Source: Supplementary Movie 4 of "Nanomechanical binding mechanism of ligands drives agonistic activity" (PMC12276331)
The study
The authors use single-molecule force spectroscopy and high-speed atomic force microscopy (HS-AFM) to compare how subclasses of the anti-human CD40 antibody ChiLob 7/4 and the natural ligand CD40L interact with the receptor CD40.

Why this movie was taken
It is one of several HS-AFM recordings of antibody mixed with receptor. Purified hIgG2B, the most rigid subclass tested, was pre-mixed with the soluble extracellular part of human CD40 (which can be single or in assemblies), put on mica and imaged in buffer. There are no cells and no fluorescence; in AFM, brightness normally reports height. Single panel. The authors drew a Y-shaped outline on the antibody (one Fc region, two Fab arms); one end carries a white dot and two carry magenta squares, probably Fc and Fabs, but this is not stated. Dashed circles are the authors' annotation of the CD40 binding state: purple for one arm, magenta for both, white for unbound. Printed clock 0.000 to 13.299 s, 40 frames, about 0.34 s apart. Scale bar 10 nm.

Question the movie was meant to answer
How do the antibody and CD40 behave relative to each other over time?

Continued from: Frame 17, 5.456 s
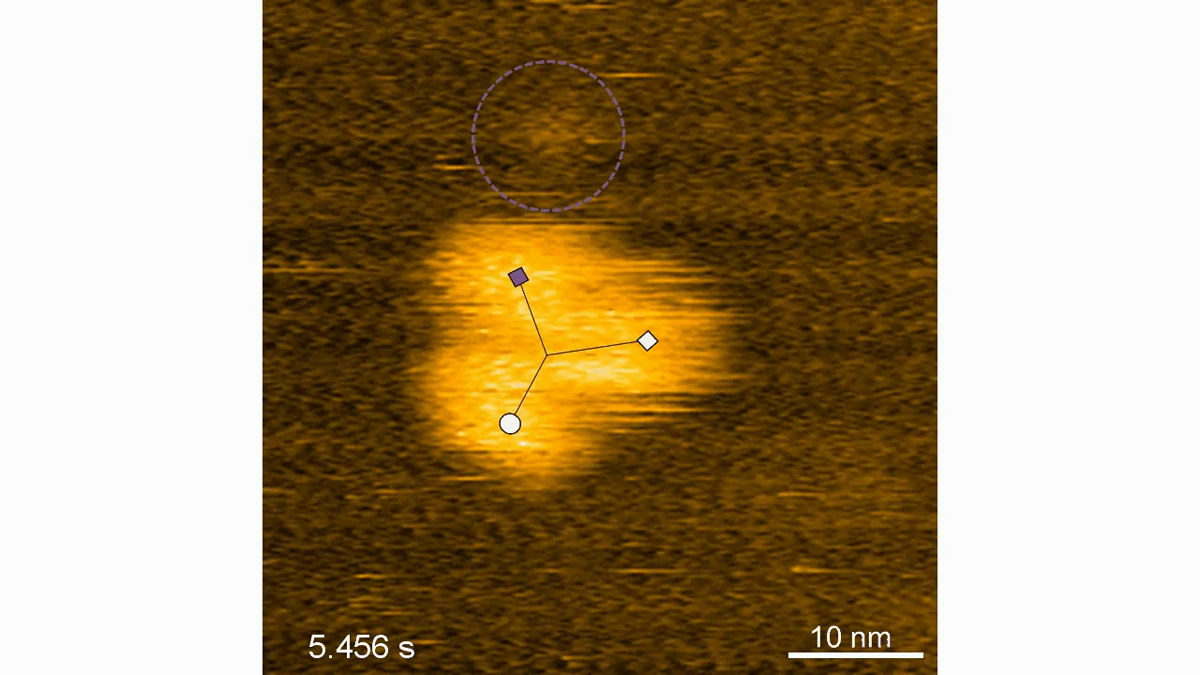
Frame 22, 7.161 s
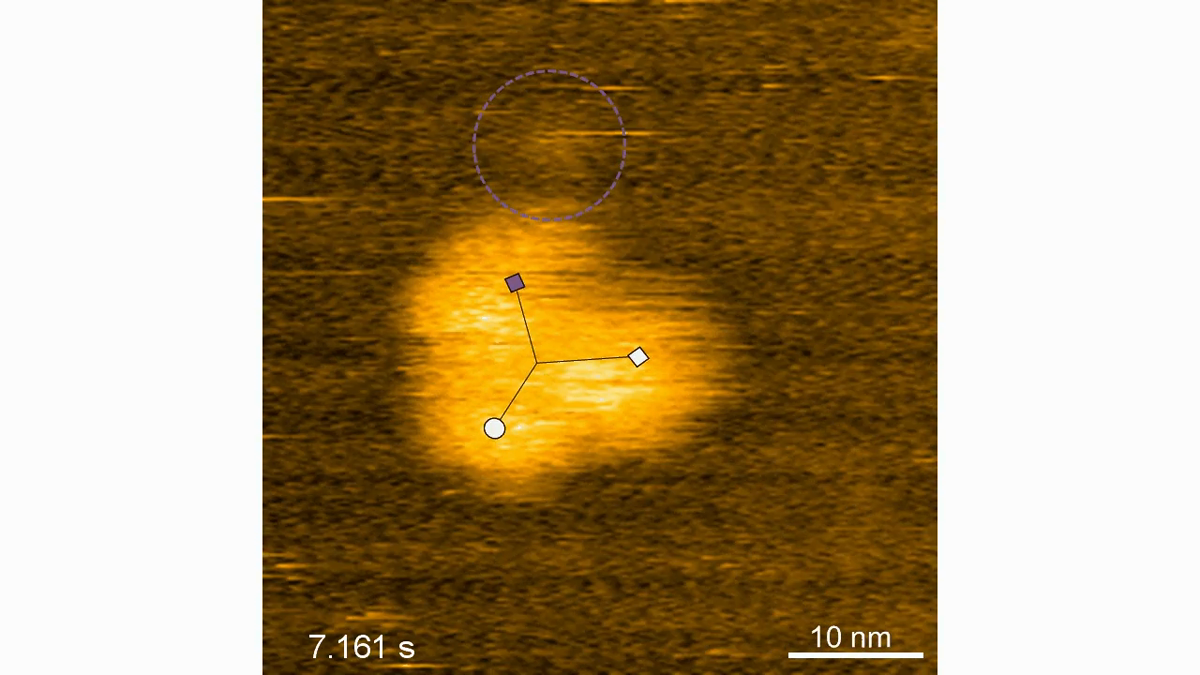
The Fab scored as empty settles, while the other is still scored as bound. By 5.797 s the drawn Y has turned by only about 7°, and this Fab's frayed edges have filled into a rounded lobe that stays mostly smooth through 6.820 s. With a mobile CD40 gone, less streaking would be expected, so this modestly supports release. But the Fab was still frayed at 5.456 s, after the scored release, and fine streaks facing the first Fab return at 7.161 s. Firmer contact with mica, later loosening, explains this equally well. No receptor is seen rebinding.

The antibody keeps its splay and its place on mica, the residual 1 nm creep being mostly scan drift. The tallest area moves among the lobes from scan to scan, as small tilts or scan variation would cause.

The first Fab now reaches nearer the faint patch, narrowing the gap by about 1 nm. The patch stays at its spot on the mica for another 1.7 s, which fits an adsorbed CD40 touched by the arm, but no continuous link is resolved and a neighbour fixed to the mica need not be bound.

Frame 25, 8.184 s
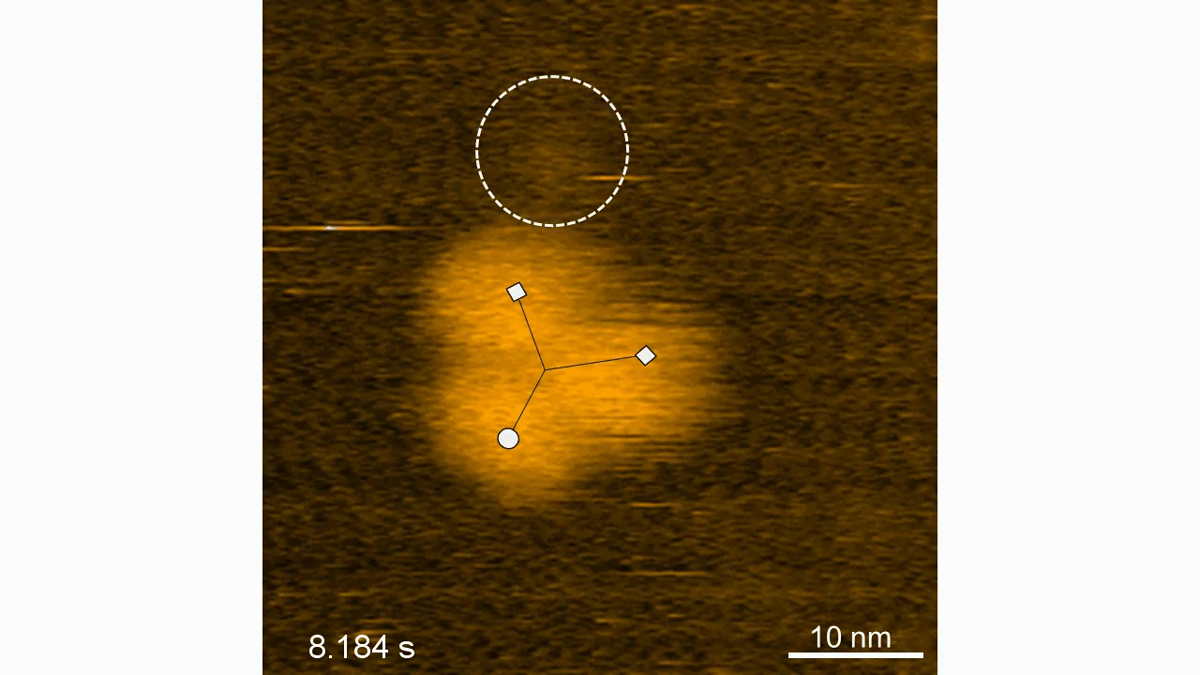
By 7.843 s the authors score the remaining arm as having released CD40, leaving the antibody with both arms scored as empty. The release coincides with a separation: the first Fab's outer end draws back by about 3 nm over 7.502 and 7.843 s while the faint patch stays fixed on the mica, widening the gap by roughly the same amount. If the patch is CD40, the arm could have let go of a receptor that remained on mica. But the Fab lobe also leans outward and a notch opens toward the presumed Fc, along a scan-line break, so the Fab may simply have flexed or slipped.

By 8.184 s the lobe has refilled, the notch is shallower and the arm reaches as near the patch as at 7.161 s, yet it is still scored as unbound. Proximity alone therefore cannot distinguish bound from free. The antibody keeps its splay and stays within about 1 nm of its place on mica. Its final dimming is probably height rescaling by a tall streak beside it.

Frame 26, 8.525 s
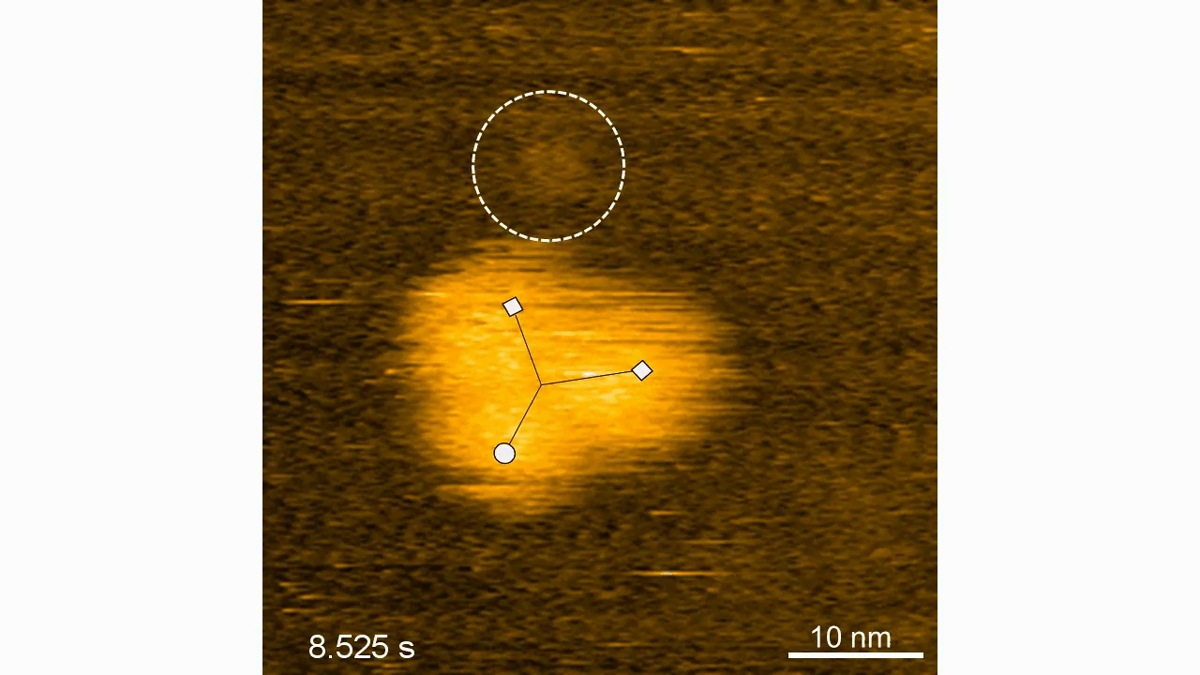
The antibody, scored as empty on both arms, loosens on mica without coming off or clearly turning. Its edges fray on nearly every side and streaks fill much of the cleft between the Fabs, so the three lobes blur toward a triangle. The first Fab spreads about 2 nm sideways while its end draws back from the patch by about 2 nm, reopening the gap a little. Both Fabs are probably rocking faster than a scan can trace. A freely moving CD40 passing between them is possible, but none is resolved and the authors mark no rebinding. A break near the tip of the presumed Fc suggests that end also slipped during the scan. The recovered height contrast fits the end of the rescaling at 8.184 s, though some lifting is not excluded.

The faint patch, still scored as unbound, does not move with any of this. It stays at the same spot on the mica, as a receptor held by the surface would, so the arm is the moving partner and the patch simply waits beside it.

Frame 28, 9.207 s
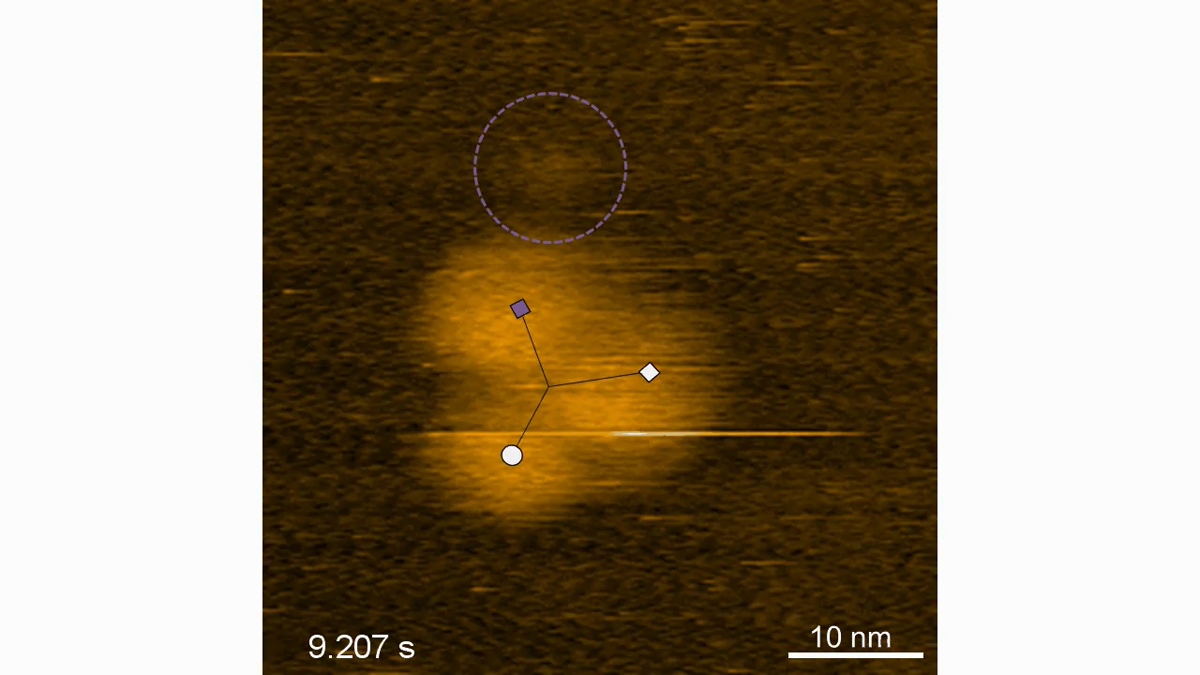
The authors score the first Fab as having recaptured CD40 by 8.866 s, about a second after its marked release, and as still holding it at 9.207 s; the other Fab stays empty. At 8.866 s this Fab narrows, stretches about 3 nm back toward the patch and points at it, with faint material partly filling the gap, but by 9.207 s the gap is dim again. The patch itself stays fixed on the mica. A receptor left on the surface beside its Fab would be well placed to rebind, because it cannot diffuse far. Rebinding is still inferred, since the arm came equally close at 8.184 s while scored as unbound, and CD40 that never let go would look much the same.

The antibody's arms also settle at 8.866 s: the frayed edges recede, and a notch reopens between the first Fab and presumed Fc. This supports transient rocking rather than lasting detachment at 8.525 s. Streaks return between the Fabs by 9.207 s, so motion probably resumes. The accompanying dimming is probably height rescaling by a tall streak, not flattening.

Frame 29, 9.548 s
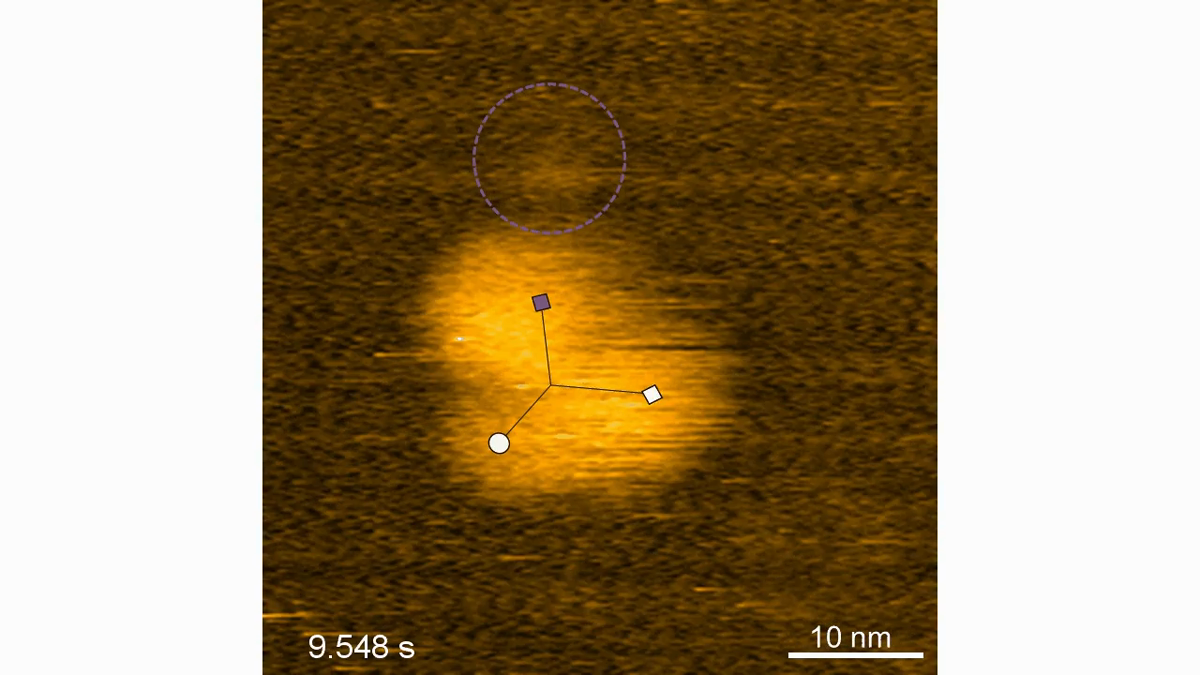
The antibody rearranges on mica while staying near the same spot: the authors' Y turns about 14° around a nearly fixed hinge, keeping the first Fab scored as bound and the other as empty. The lobes only partly support a rigid turn. The presumed Fc draws its end in by about 2 nm and loses roughly a fifth of its height relative to the Fabs, and the empty Fab moves toward it, so the two merge into one broad mass. The first Fab's lobe hardly turns. A break in the scan lines crosses the molecule between these parts, so the Fc and empty Fab may have slipped or flexed partway through the scan.

The faint patch stays in place on the mica across its gap, although a rigid turn would have swung a stiffly attached CD40 sideways by about 4 nm. A receptor resting on mica, with a loose or absent link to an unmoved first Fab, explains this best, so rebinding gains no clear support. The antibody's recovered height contrast fits the rescaling suggested at 9.207 s.

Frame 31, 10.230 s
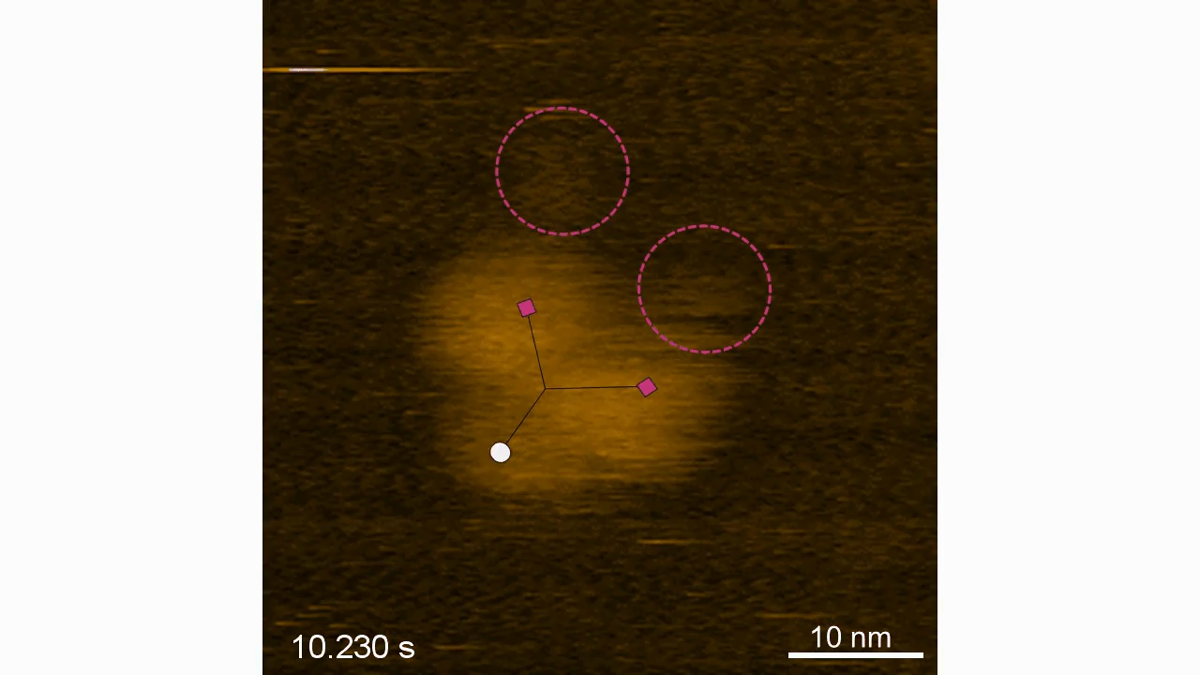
The antibody is again scored as holding CD40 on both arms by 9.889 s and still at 10.230 s, almost 5 s after the restless Fab was marked as releasing its receptor. Low material appears beside the second Fab, toward the first, reaching beyond the arm's edge. At 9.889 s it stands about twice as high as when this Fab was scored empty, though at 10.230 s it is thinner and more broken. That Fab could have captured a CD40 arriving from solution or mica, or regained the original; the movie cannot tell which. The material arrives one frame after the second Fab and presumed Fc shifted together, so a newly exposed part of the antibody, or a rocking arm, is a good alternative.

The Fc–second Fab mass stays merged, with the presumed Fc still drawn in and low, although the drawn Y turns back by about 6°. Double occupancy, if real, therefore comes with a rearranged lower body but not with collapse of the splay. At 9.889 s the first Fab separates more cleanly from the broad mass, but the notch softens again by 10.230 s. The patch beyond the first Fab stays in place on the mica across its gap. Both faint features lose contrast at the end as a tall streak rescales height, so their dimming does not show release.

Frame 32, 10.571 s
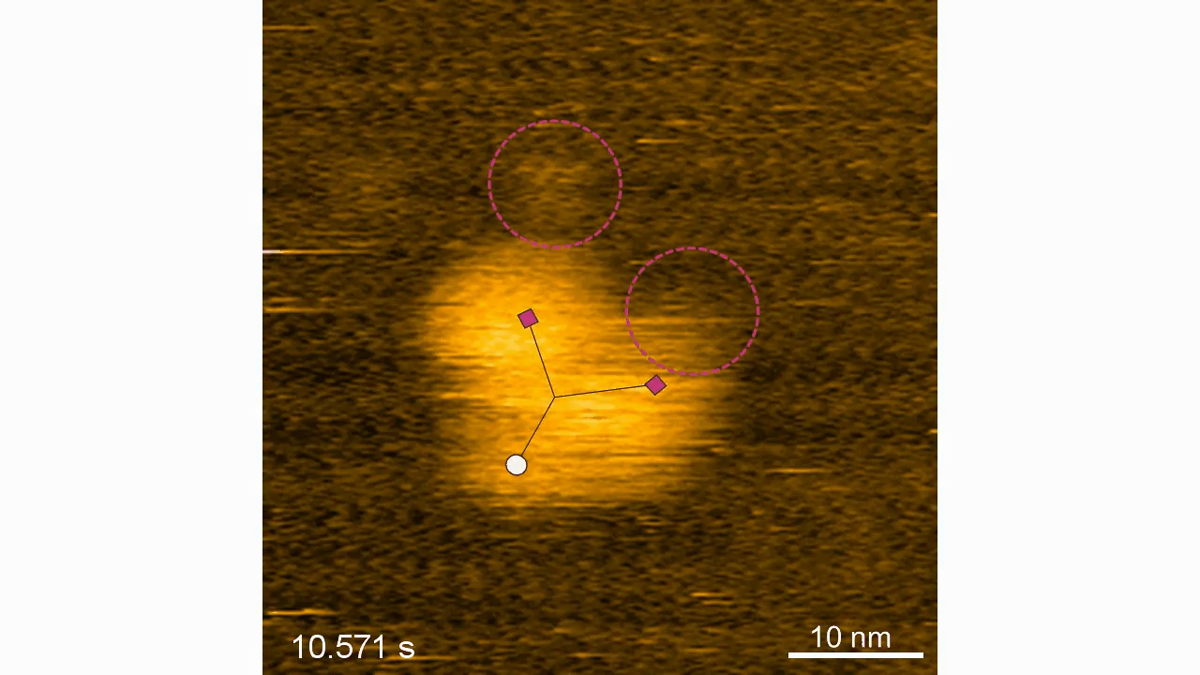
The antibody stays on mica with its three lobes splayed and its presumed Fc still drawn in. The drawn Y turns by roughly 6° and shifts about 1 nm, but the lobes show no clear turn and their centre keeps its place relative to the bare mica, so no slip of the surface contacts is evident. Height contrast returns across the antibody and bare mica together, which confirms that the dimming at 10.230 s was rescaling, not flattening or loss of CD40.

Both arms are still scored as bound. The faint patch beyond the first Fab reappears at the same spot on the mica, keeping its gap. Such stillness fits an adsorbed receptor, whether or not the Fab holds it. The authors place the second CD40 about 2 nm closer to its Fab, where low streaks merge with the arm's frayed edge. A receptor drawing in on a flexible attachment is possible, but the other antibody edges are frayed too, so rocking of the Fab explains this just as well, and recapture remains unconfirmed.

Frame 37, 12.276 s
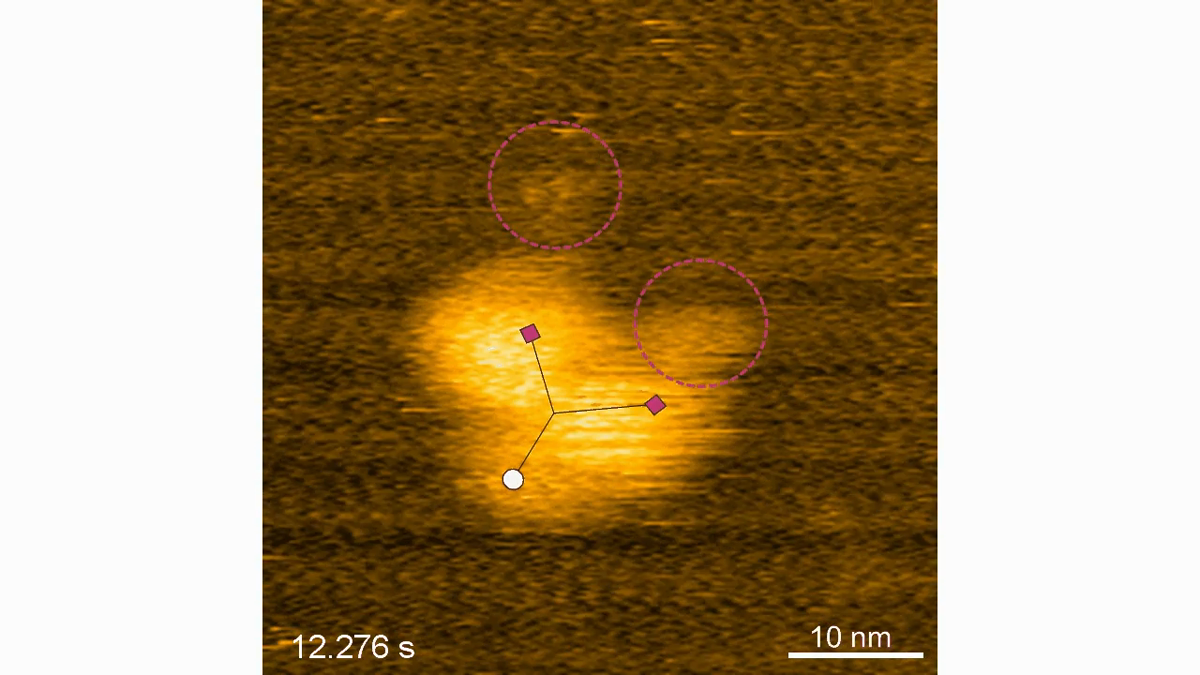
The antibody swings on mica, and the authors score its first Fab as losing and then recapturing CD40, while the second Fab stays bound. At 11.253 s the antibody turns by about 19°, and its outline follows the drawn Y this time. The first Fab's end draws back, but the faint patch stays fixed on the mica, widening the gap by roughly 3 nm. By 11.594 s the drawn Y has turned back, though the arm has only partly returned and is still scored as unbound; by 11.935 s the gap has narrowed to nearly its former width and the arm is again scored as bound. Release and rebinding of a mica-held CD40 would fit, but so would an arm moving past a patch it never held.

Low material beside the second Fab persists throughout. It is present at 10.912 s, lies between the arms at 11.594 s, touching both, then returns to the outer side. By 12.276 s it is a rounded low lobe adjoining the second Fab, separated from the first by a cleft. Surviving the swing makes it the best candidate for CD40 on a flexible attachment there and strengthens the recapture scored at 9.889 s. The presumed Fc remains low and drawn in after the swing, however, so part of a rearranged or rocking Fab is not excluded.

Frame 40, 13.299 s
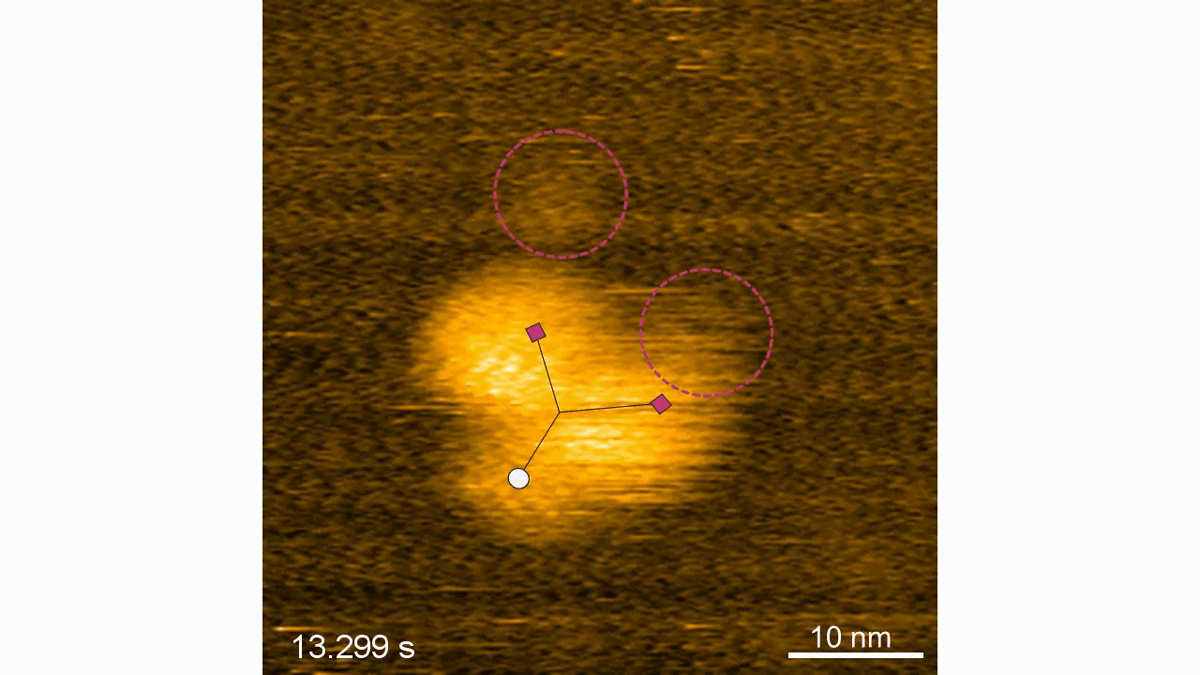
The antibody ends the movie nearly at rest on mica, splayed and still scored as holding CD40 on both arms, while the candidate receptor beside its second Fab becomes less steady but does not disappear. The low lobe there is still outlined at 12.617 s and breaks into streaks by 12.958 s, which persist at 13.299 s, yet its average height stays about the same. The drawn Y moves only about half a nanometre, so a large slip of the whole antibody is unlikely to be the cause. A CD40 swinging on a flexible tether would produce this, but the second Fab's outer edge also frays, so rocking of the arm remains possible. The streaking shows motion, not release.

The faint patch beyond the first Fab persists about 16 nm from the hinge, still across a dim gap and still at the spot on the mica where it began. Overall, the antibody keeps its place and broad splay through the scored releases and rebindings, its first Fab moving toward and away from an immobile candidate receptor. That fits reversible binding to a surface-held CD40, but neither arm's exchanges are directly resolved, and this movie cannot test clustering or signalling.

